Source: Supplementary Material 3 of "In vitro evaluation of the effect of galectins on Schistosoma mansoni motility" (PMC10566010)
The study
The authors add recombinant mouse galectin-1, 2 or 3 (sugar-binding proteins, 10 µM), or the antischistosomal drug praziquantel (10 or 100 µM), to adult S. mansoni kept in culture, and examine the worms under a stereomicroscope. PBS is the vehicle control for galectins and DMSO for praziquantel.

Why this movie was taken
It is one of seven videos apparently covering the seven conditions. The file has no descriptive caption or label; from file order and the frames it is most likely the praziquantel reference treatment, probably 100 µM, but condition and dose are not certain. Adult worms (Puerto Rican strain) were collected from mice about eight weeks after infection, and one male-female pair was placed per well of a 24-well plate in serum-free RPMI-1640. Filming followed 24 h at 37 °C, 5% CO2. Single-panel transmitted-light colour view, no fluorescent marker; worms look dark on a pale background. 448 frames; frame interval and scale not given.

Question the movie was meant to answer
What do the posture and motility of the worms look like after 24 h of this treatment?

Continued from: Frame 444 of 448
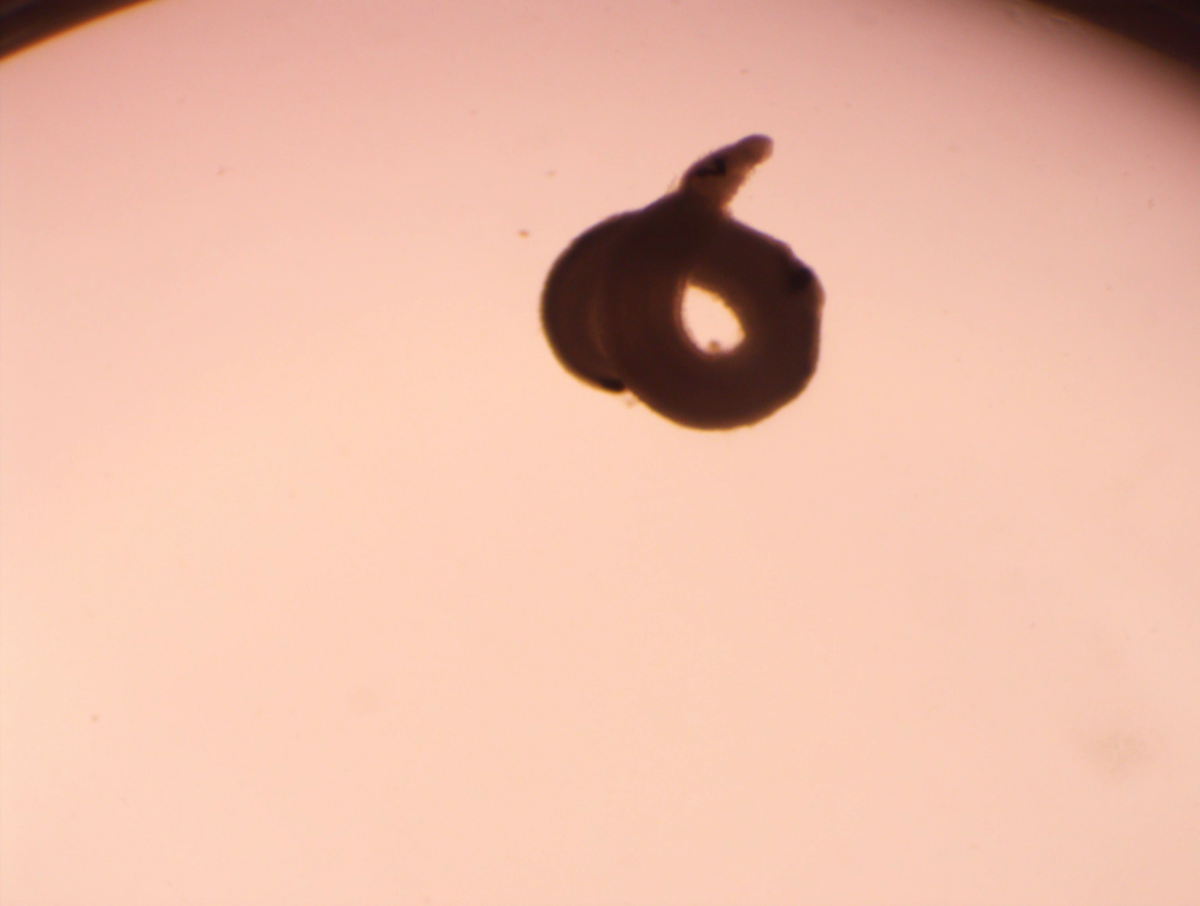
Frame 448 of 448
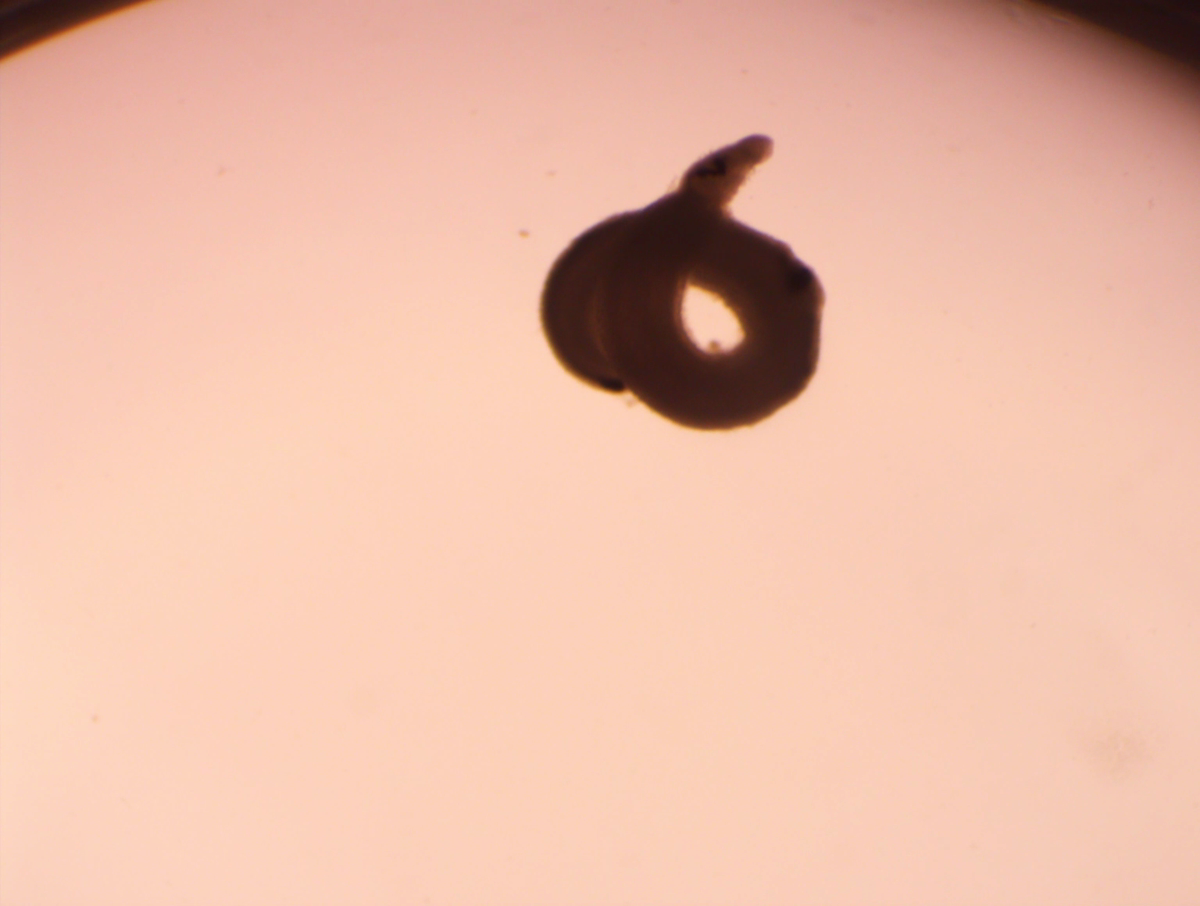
The worm ends the movie in the coil it began with. Through these last four frames the free end keeps its angle and length, the ring's gap and outer bump hold their outlines, and the probable haemozoin stays in place, so neither body-wall nor gut muscle makes a resolvable movement. Added up since the first frame, the free end has crept outward by less than 1% of the body's width, smoothly and without a pulse. That is too little and too steady to count as muscle activity; a weak current in the medium could do it, and so could very slow relaxation or slight drift of the view.

With no body traceable from end to end and no scale, shortening was never measured. If this is praziquantel, calcium-driven contracture established before filming probably holds the posture, while a worm that died coiled, or less likely a long rest, remains possible. The movie thus supports a tightly coiled, motionless state at about 24 h, but it cannot show how that state arose, whether the worm is alive, or whether it could recover once the drug is washed out.

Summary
Adult *S. mansoni* moves by alternately contracting and relaxing circular and longitudinal muscle beneath its living tegument. In other work, praziquantel opens the worm's TRPM_PZQ channel; calcium enters, the worm goes into spastic paralysis, and the tegument is damaged (PMC6901322). The drug-evoked current was recorded in nerve tissue rather than muscle (PMC11732042), so the contraction may be partly driven through nerves.

In this movie the worm tissue formed a tight, opaque ring with an overlapping arc and one short, tapered free end at frame 1, and kept that arrangement to frame 448. No frame showed the free end bending or retracting, or the ring's gap opening or closing, and no twitch appeared between any two frames. The free end crept by less than 1% of the body's width in all, smoothly. Fine specks in the medium also crept slowly, so a weak current could explain it; slow relaxation or drift of the view could too. The dark gut material, probably haemozoin, flickered with image quality but did not travel.

The posture was therefore established before filming. If this is praziquantel, sustained calcium-driven contracture probably holds it, but death in this posture would also fit. A long rest is less likely; the unknown frame interval prevents excluding it. Shortening was never measured: if the magnification is the same, the ring's body is no thicker than the stoutest worm in the study's other films.

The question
The movie answers clearly for posture and motility in this well: tightly coiled, with no detectable movement, as frames 1, 82, 243, 371 and 448 show by their matching outlines. Movements too small to resolve could be missed. Five other films of the same study, with about the same number of frames but no treatment labels, all show worms that bend, stretch or sweep an end. One of them coils into a ring and opens again, so a coil alone is not abnormal; a coil that never changes is what sets this well apart.

It cannot show that the treatment caused this state. The condition is inferred partly from these frames, the comparison films do not say which is the control, there is no before-treatment view, and one well gives no measure of variation. Nor can I tell whether both partners are present, whether they are alive, or whether they could recover after washout. In other work, recovery from praziquantel depends on dose, and tegument vacuoles become irreversible above about 3 µM (PMC7366562).

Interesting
The overlapping arc may be the partner, lying against the ring. If so, both worms were immobile and had not drifted apart. Confidence is low: it could be another turn of one body, with the female hidden in the male's canal or absent. The other films also show a single outline each. Gently uncoiling the worms, or staining sex-specific organs such as testes and ovary, would tell.

The ring's outer side carries a small bump with a dark spot throughout, and the end of the overlapping arc carries a second dark patch. The bump could be a tegument bleb, a fold, or a body end; either dark area could be gut pigment. I am sure they persist, but not what they are. Scanning electron microscopy and histological sections would distinguish these.

The free end contains compact dark material that did not move. If it is haemozoin, gut muscle may be as inactive as the body wall, or the gut may simply be resting; in at least one other film similar pigment is visibly rearranged as the worm moves. Whether this end is head or tail is unresolved, so the lack of expelled pigment means little. I am moderately confident of the pigment, but much less of gut paralysis. Polarised-light imaging could support the identification; high-magnification filming before, during and after washout could test gut movement.

